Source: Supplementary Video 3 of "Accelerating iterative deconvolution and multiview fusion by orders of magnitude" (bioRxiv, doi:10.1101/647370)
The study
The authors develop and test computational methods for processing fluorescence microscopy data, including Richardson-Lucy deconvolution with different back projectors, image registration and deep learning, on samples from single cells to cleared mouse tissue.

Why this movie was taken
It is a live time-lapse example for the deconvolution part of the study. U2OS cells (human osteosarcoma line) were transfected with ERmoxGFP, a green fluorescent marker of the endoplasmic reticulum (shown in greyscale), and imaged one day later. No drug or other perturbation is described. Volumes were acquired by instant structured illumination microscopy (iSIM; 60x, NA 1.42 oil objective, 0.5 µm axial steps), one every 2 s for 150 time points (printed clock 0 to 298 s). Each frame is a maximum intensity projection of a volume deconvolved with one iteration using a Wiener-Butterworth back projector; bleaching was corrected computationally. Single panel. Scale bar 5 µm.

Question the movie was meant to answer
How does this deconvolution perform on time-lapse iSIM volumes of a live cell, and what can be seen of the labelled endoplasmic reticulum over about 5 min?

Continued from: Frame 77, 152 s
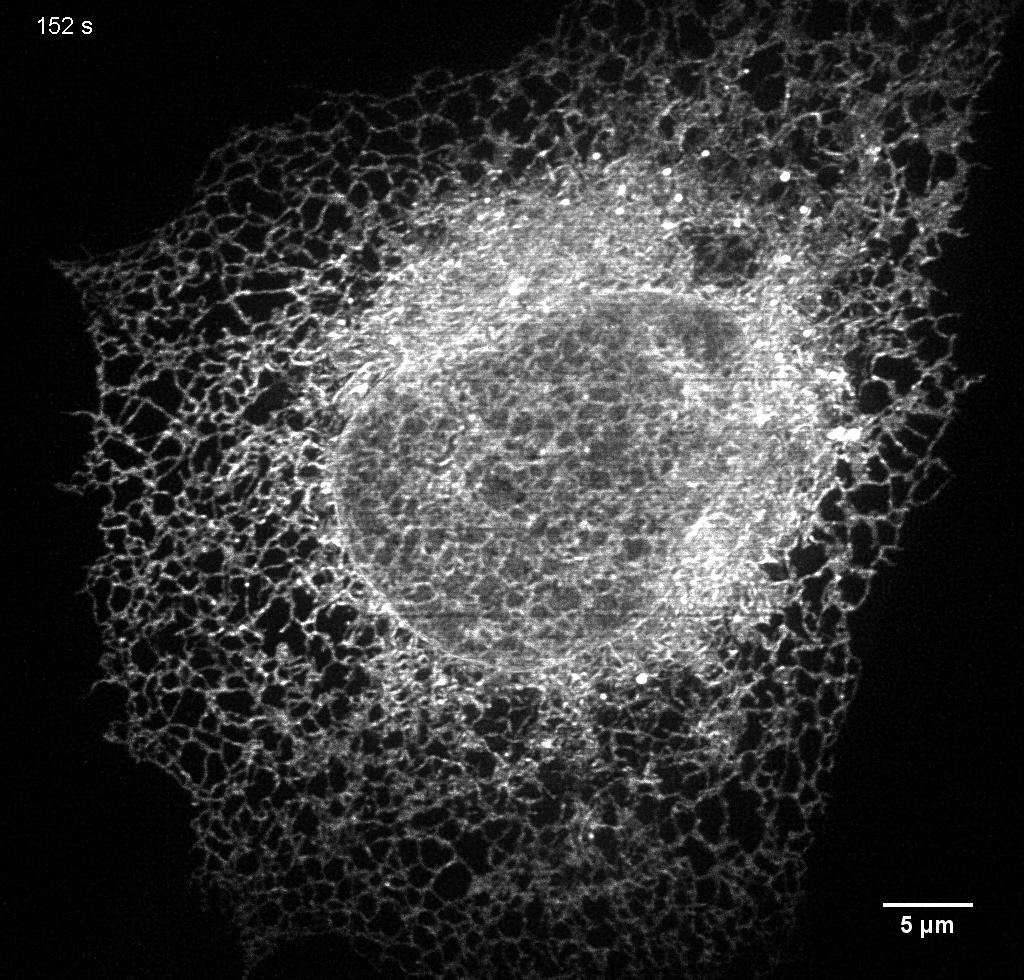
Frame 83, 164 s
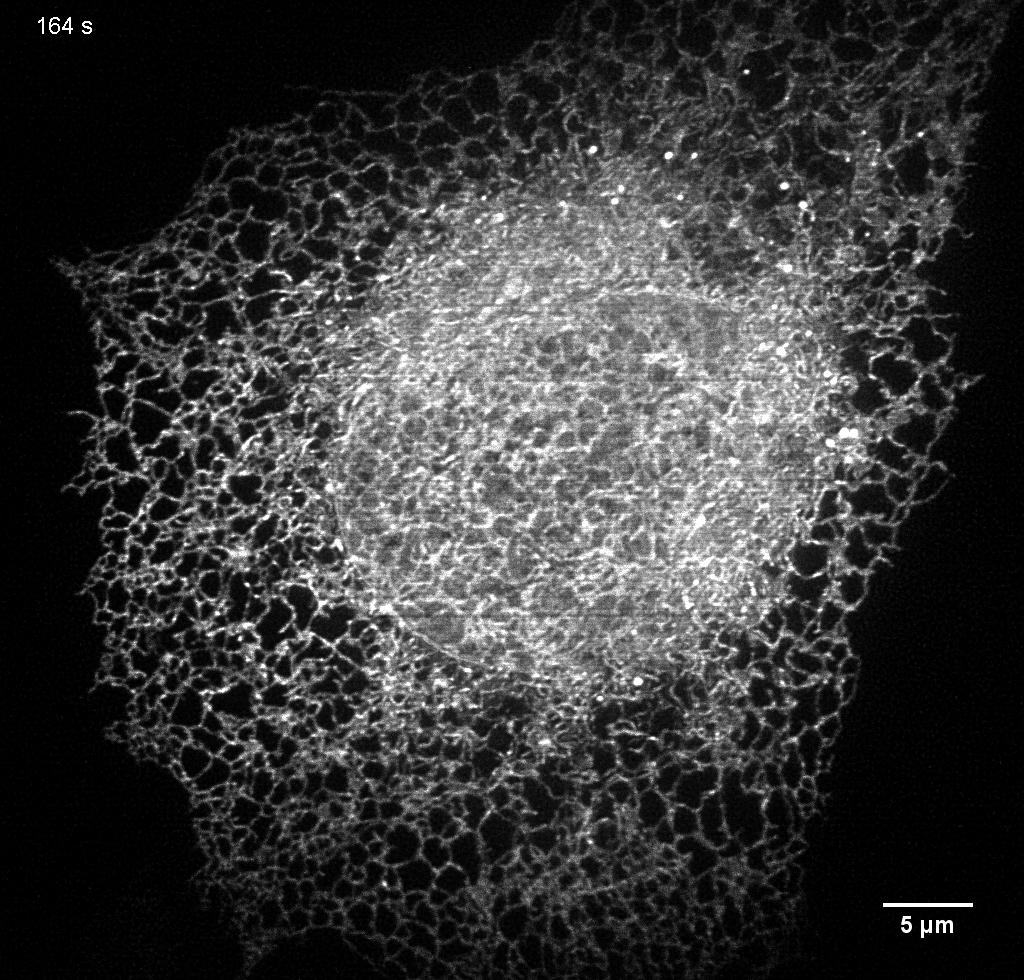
The ER's most sweeping change is probably again a shift in imaged depth. The nuclear rim weakens at 158 s, recovers by 160 s, then largely fades by 164 s as mesh strengthens across the nucleus and the peripheral polygons below it sharpen. The thin periphery lies close to the coverslip, so their sharpening together suggests that this mesh is mainly ER beneath the nucleus. Tubules cross the ER-poor area while the rim is still clear, supporting some real occupancy; its fuller covering at 164 s remains ambiguous.

Peripheral tubules continue local turnover. The upper-right clearing, subdivided at 152 s, reopens by about 162 s, as expected if links across an ordinary polygon come and go. Beside the nucleus some gaps close while others widen, and the margin barely moves.

The largest punctum stays within about 0.3 µm, extending its pause. The bright cluster at the nucleus's far side now separates into distinct spots, favouring gathered puncta over packed ER.

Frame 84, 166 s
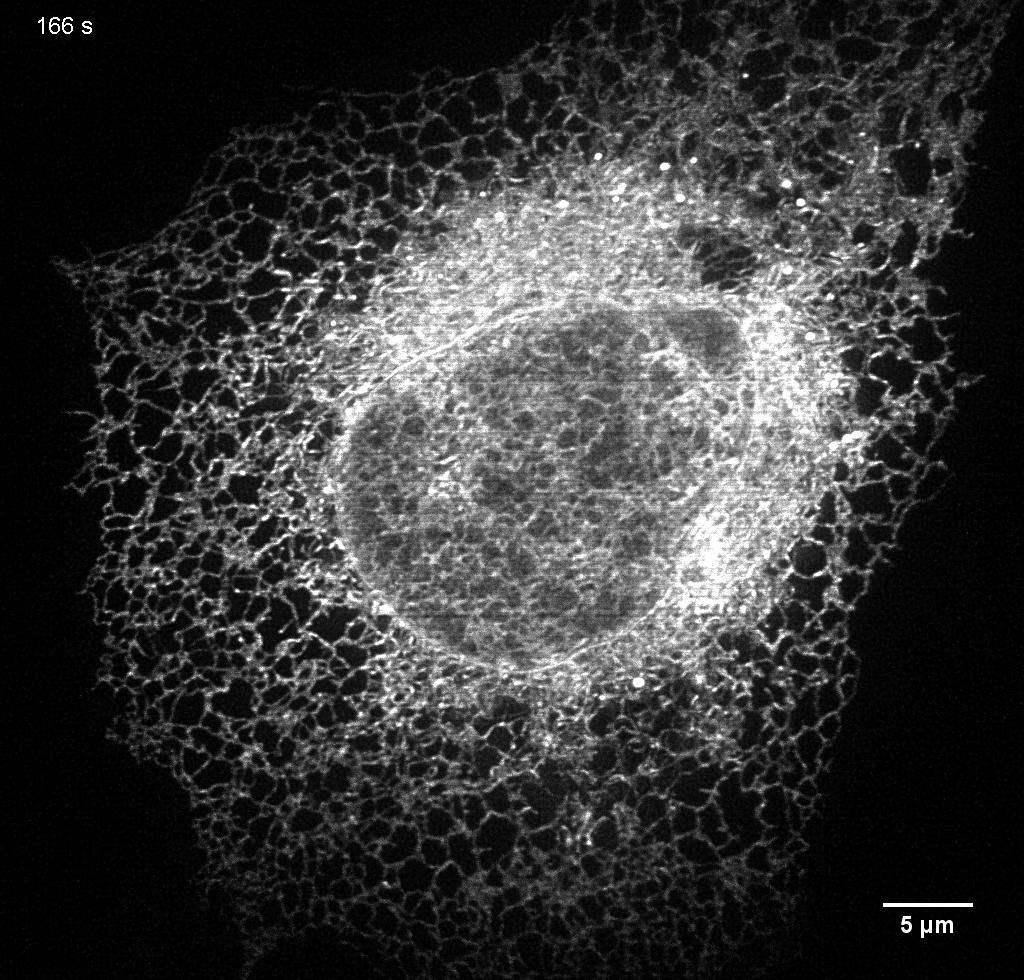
The ER is probably not reorganising around the nucleus here; the imaged depth is moving back up through it. Within one 2 s step the nuclear envelope rim returns almost all the way round, the ER flanking the nucleus brightens and the mesh across the nucleus fades, too fast and too coordinated for membrane redistribution. Short bright segments within that mesh keep their places, so the same ER persists with less contrast. This fits the mesh lying mainly beneath the nucleus, with thicker perinuclear ER stacked at mid-nuclear height.

The ER-poor area beyond the nucleus darkens again, but fine, roughly parallel tubules still cross it with the rim sharp. Tubules therefore really occupy it, while its fuller covering at 164 s was largely a depth effect.

Peripheral polygons, including the upper-right clearing, mostly keep their layout, and the largest punctum remains paused. The spots beyond the nucleus's far edge blur into an elongated mass, so how distinct they look depends partly on depth.

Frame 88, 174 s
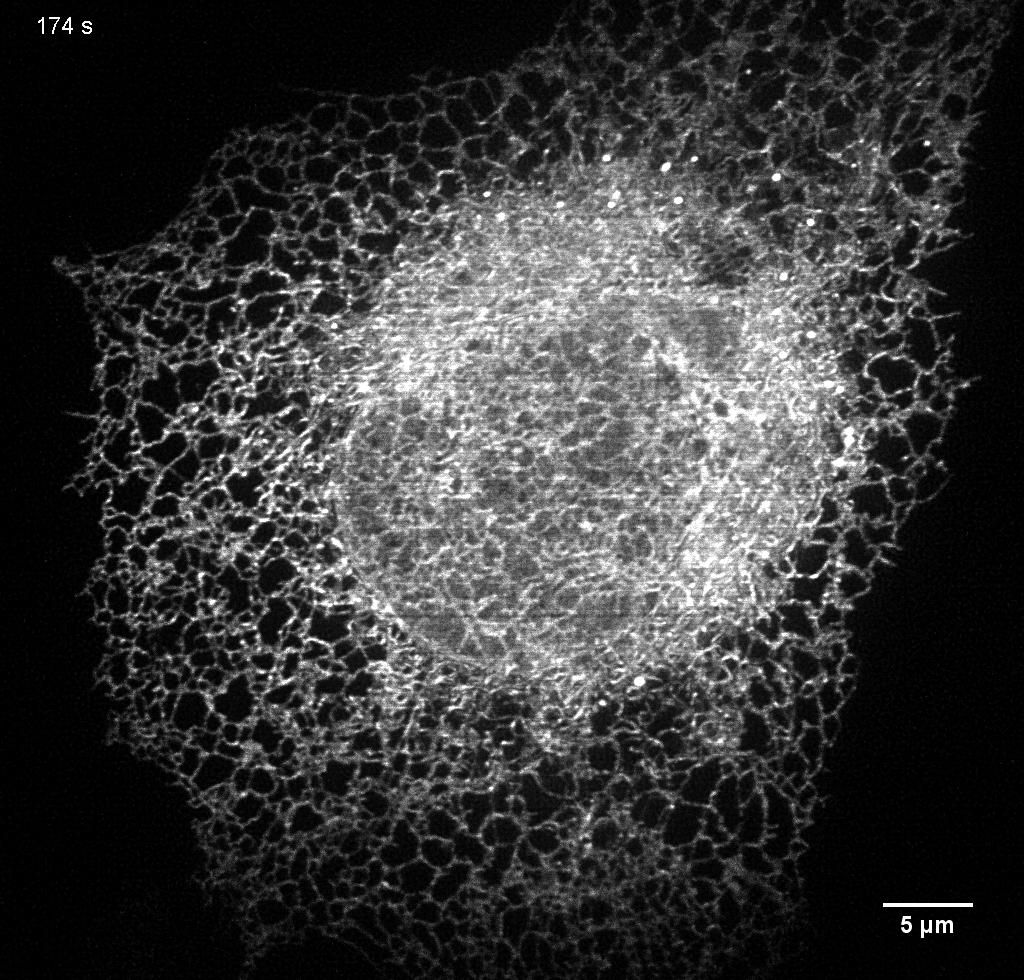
The ER around the nucleus is probably still being sampled at shifting depths. The envelope rim weakens at 168 s, recovers at 170 s and largely fades by 174 s, while bright perinuclear ER follows the same reversals and the peripheral polygons sharpen at the end. Parallel tubules cross the ER-poor area throughout, but its fuller covering at 174 s again coincides with loss of the rim.

Peripheral tubules keep turning over. Beyond the nucleus, an almost circular polygon becomes angular within a few seconds, probably as junctions slide and tension along its tubules rebalances. The upper-right clearing is again crossed by tubules. Beside the nucleus, the blind-ended tubule that had kept its tip fixed for about 150 s is joined by 174 s to another tubule at that same spot, so the holding point becomes part of the mesh.

Two neighbouring puncta above the nucleus separate from about 1.3 to 3 µm, mostly by 170 s. If their identities hold, their divergence favours independent, possibly motor-driven transport over shared flow. The largest punctum stays paused. The cluster at the nucleus's far side changes arrangement, further suggesting that it contains movable bodies, although depth could contribute.

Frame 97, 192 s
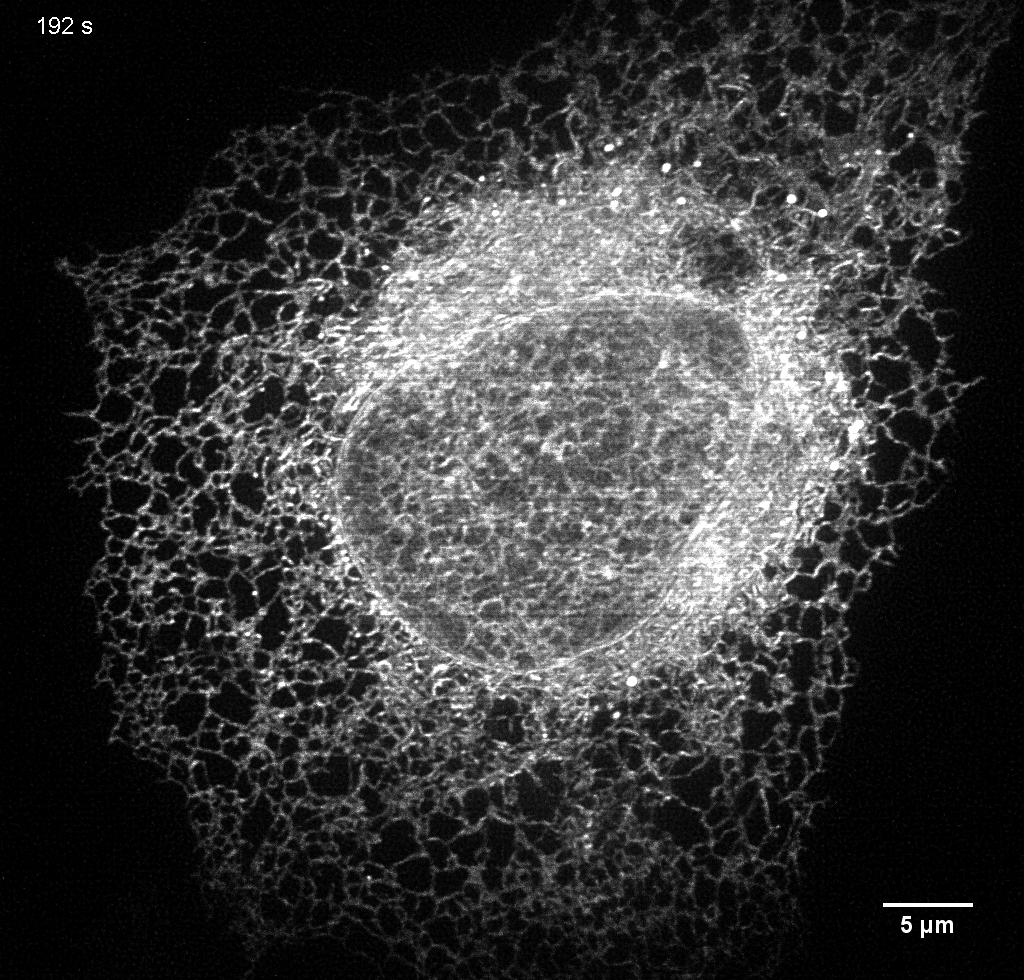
The mesh across the nucleus probably changes through more than a shift in imaged depth. The nuclear envelope rim returns by 180 s while a bright ER band with small round gaps still crosses the nucleus. By 184 s the rim stays clear but the band has largely faded; traces return at 186 s, and by 192 s only a short bright strand remains. Rim sharpness therefore does not fully predict this band. Local ER redistribution could contribute, though ER at another height, or an envelope fold, might still be crossing in and out of focus.

The peripheral ER keeps rewiring. A rounded opening with thin tubules inside appears just below the nucleus, and the polygon beyond its far side widens, while the margin hardly moves.

The two puncta that had separated come back to about 1.9 µm, so their divergence was not sustained. Reversible motor-driven transport or motion of surrounding ER could explain that. The largest punctum moves only about 0.4 µm, and its pause continues.

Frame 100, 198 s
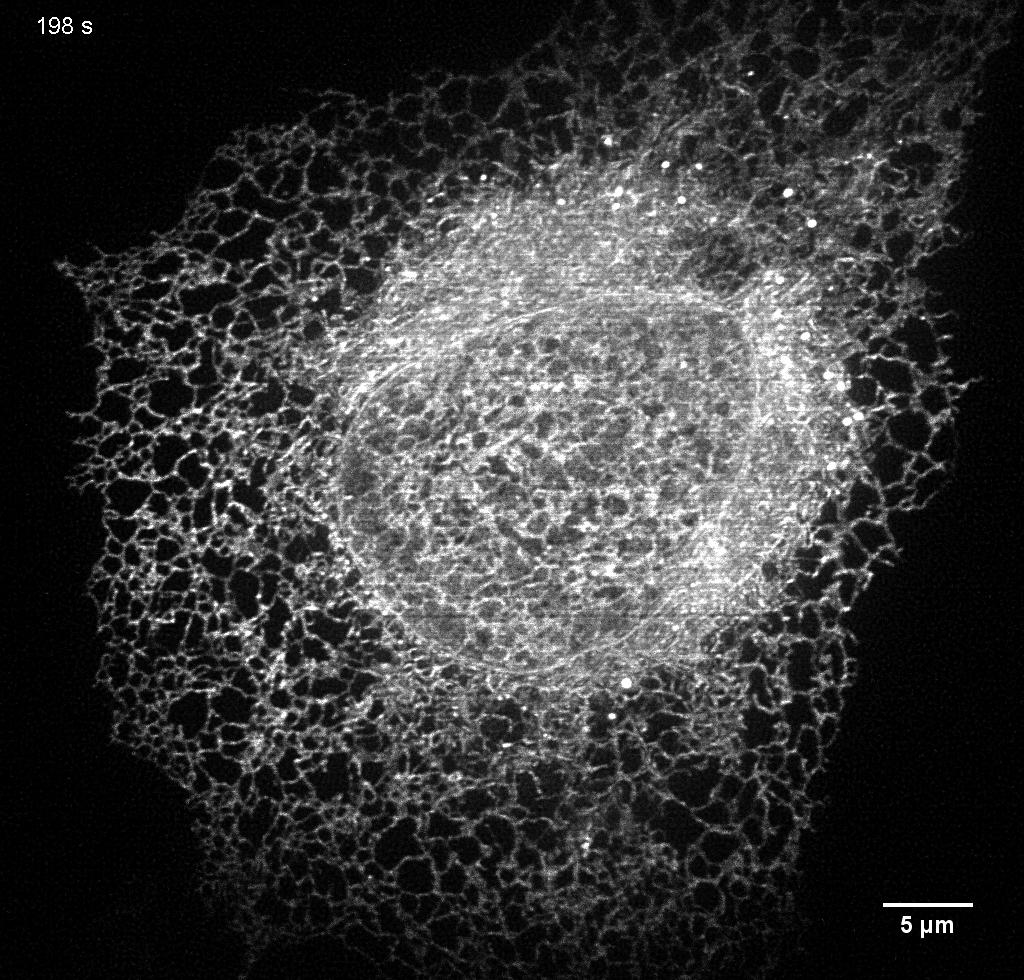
The ER across the nucleus is probably being sampled lower again, this time gradually. From 194 s the nuclear mesh resolves into separate polygons while the envelope rim thins and the flanking ER loses contrast. A short bright strand near the nucleus's upper end fades by 196–198 s as the mesh strengthens, so the two probably lie at different heights; an envelope fold would fit the strand. This limits how much local redistribution must explain, though individual gaps within the mesh also change shape.

The peripheral ER keeps turning over its links: the wide polygon beyond the nucleus's far side is crossed by tubules by 198 s, while the margin holds.

Of the two puncta above the nucleus, one moves about 0.8 µm toward its nearly still partner by 194 s, and the pair then separates to about 2.2 µm, so they move independently. The largest punctum and its small neighbour instead shift about 0.3 µm together, perhaps carried by surrounding ER or cytoplasm.

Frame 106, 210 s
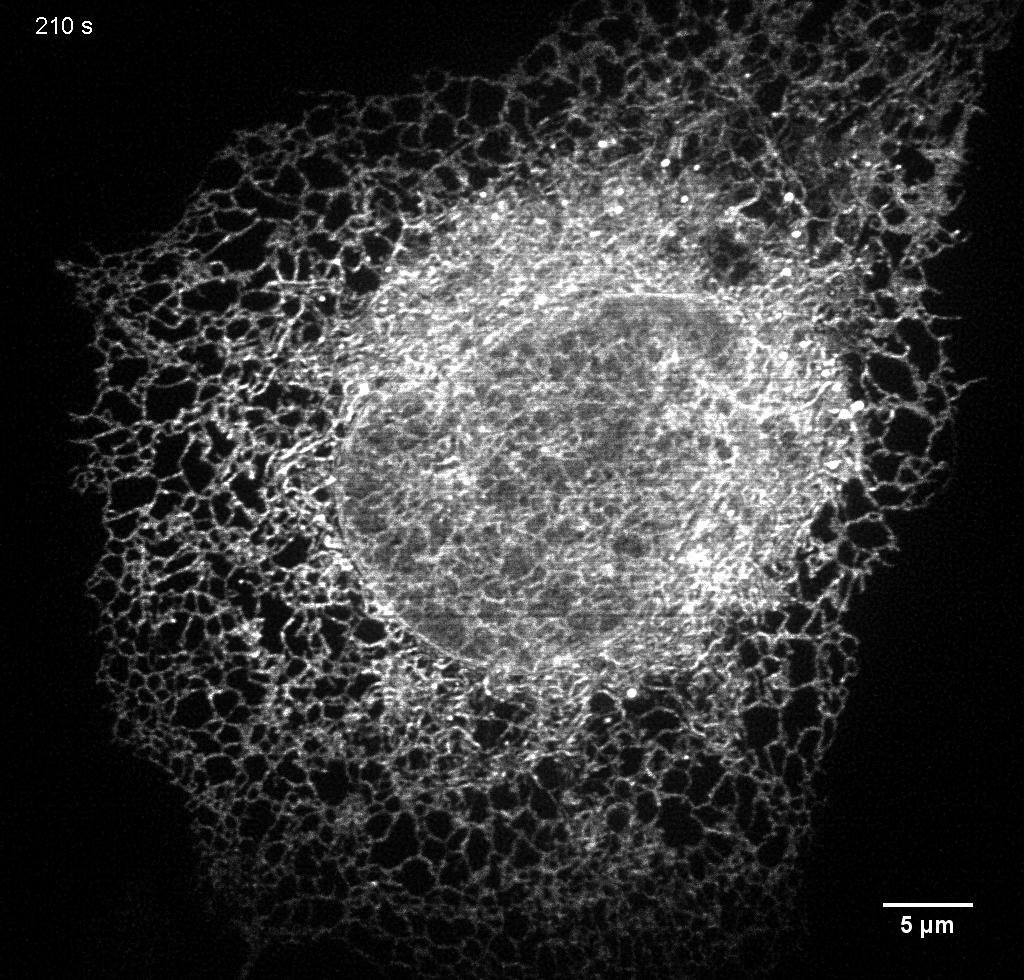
The ER across the nucleus is probably being sampled at several heights again rather than rebuilt. Its polygonal mesh weakens by 202 s, is crisp again at 206 s and fades by 210 s. The short strand near the nucleus's upper end varies the opposite way, clear at 204 s, faint at 206 s and back at 208 s, which strengthens the view that it lies at a different height. At both 202 and 210 s, granular, bright ER hides the rim on the side toward the nearer cell edge while the upper rim stays sharp. ER overlapping a sloping nuclear surface could explain this, so rim sharpness is not one reading for the whole nucleus.

The peripheral ER keeps rewiring: gaps open just below the nucleus by 210 s, while the margin holds.

The largest punctum moves about 0.6 µm away from the nucleus, but its small neighbour does not follow, which weakens shared carriage. Above the nucleus, one of the paired puncta ends about 1 µm away, moving mostly after 204 s. Its partner makes a 0.8 µm excursion at 206 s and returns to within about 0.3 µm of its start. The two shift together briefly at 206 s, so shared motion of the surroundings contributes, but their net paths differ.

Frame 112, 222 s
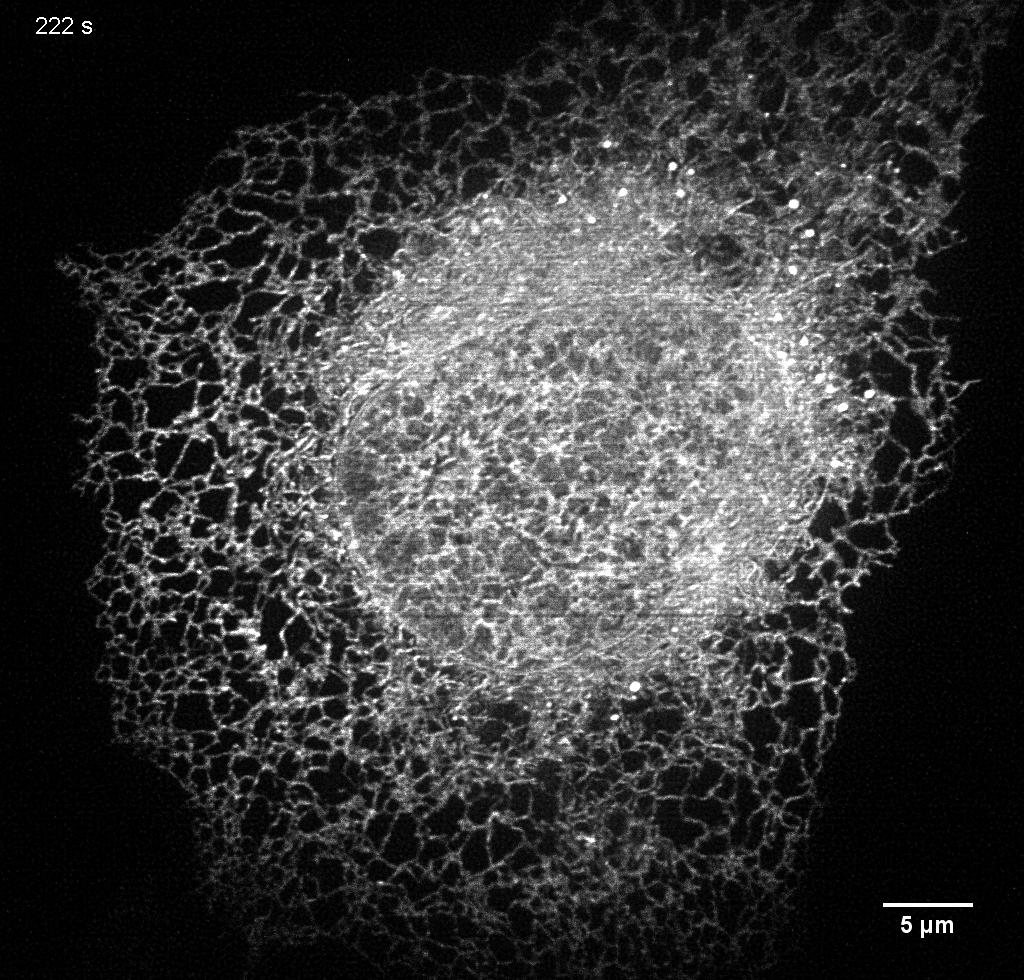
The ER across the nucleus is probably being sampled progressively lower over about 10 s, with no sign of it being rebuilt. By 212 s the granular ER clears from the nucleus's far side and the envelope rim is clear almost all the way round. The rim then fades stepwise as the nuclear mesh sharpens into polygons by 222 s. Flanking perinuclear ER loses contrast with the rim, repeating the earlier pattern and supporting mesh beneath the nucleus. The ER-poor area narrows by 216 s while the upper rim is still sharp, so tubules probably encroach on it, though its further shrinkage by 222 s is confounded by depth.

Peripheral tubules keep exchanging links: polygons toward the cell's left margin widen, while a gap beside the largest punctum partly fills and the margin holds.

Two touching spots in the cluster at the nucleus's far edge separate to about 1.7 µm, supporting movable bodies. The largest punctum and its small neighbour each shift only about 0.4 µm, so neither makes a long run.

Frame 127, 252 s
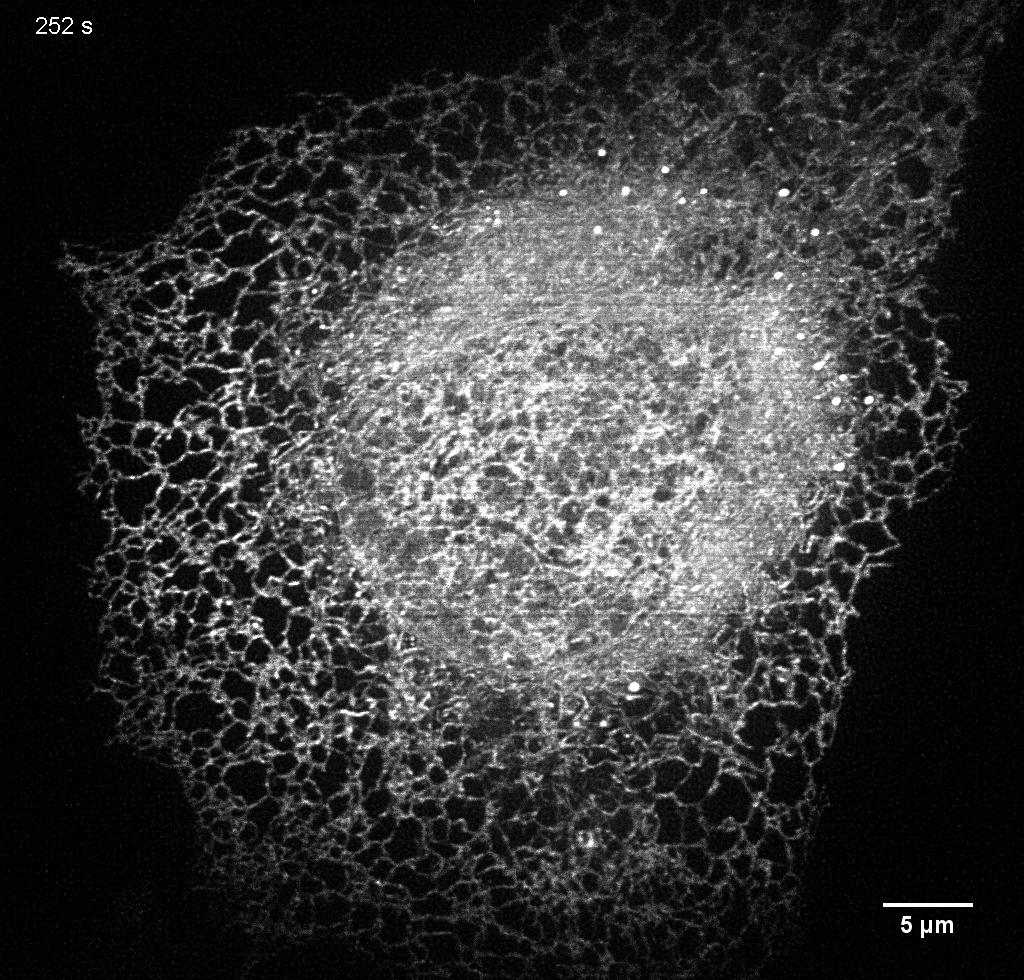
The ER around the nucleus is probably being sampled at repeatedly changing heights, with no sign of it being rebuilt. The envelope rim weakens at 228 s, returns by 234 s, dips at 236 s and is clear again from 238 to 242 s, when the flanking perinuclear ER brightens. It fades by 248 s, recovers for one volume at 250 s and is largely lost by 252 s as the mesh across the nucleus strengthens. One wide gap in that mesh keeps its place through most of these changes, supporting a persistent ER layer whose contrast varies with depth. Parallel tubules still divide the ER-poor area at 248 s and 252 s, although it was darker with the sharp rim at 242 s.

Peripheral tubules keep rewiring. The long spaces near the cell edge beyond the nucleus's far side become smaller polygons by 252 s, while a rounded polygon opens below the nucleus; junction sliding or new fusion offset by link loss would explain this. The upper-right clearing shrinks to about 1 µm² around 240 s and has begun to reopen by 252 s. The margin shifts only slightly at its fine tips.

The largest punctum stays within about 0.4 µm, an even longer pause, and several others move less than 1 µm, consistent with confinement between occasional runs.

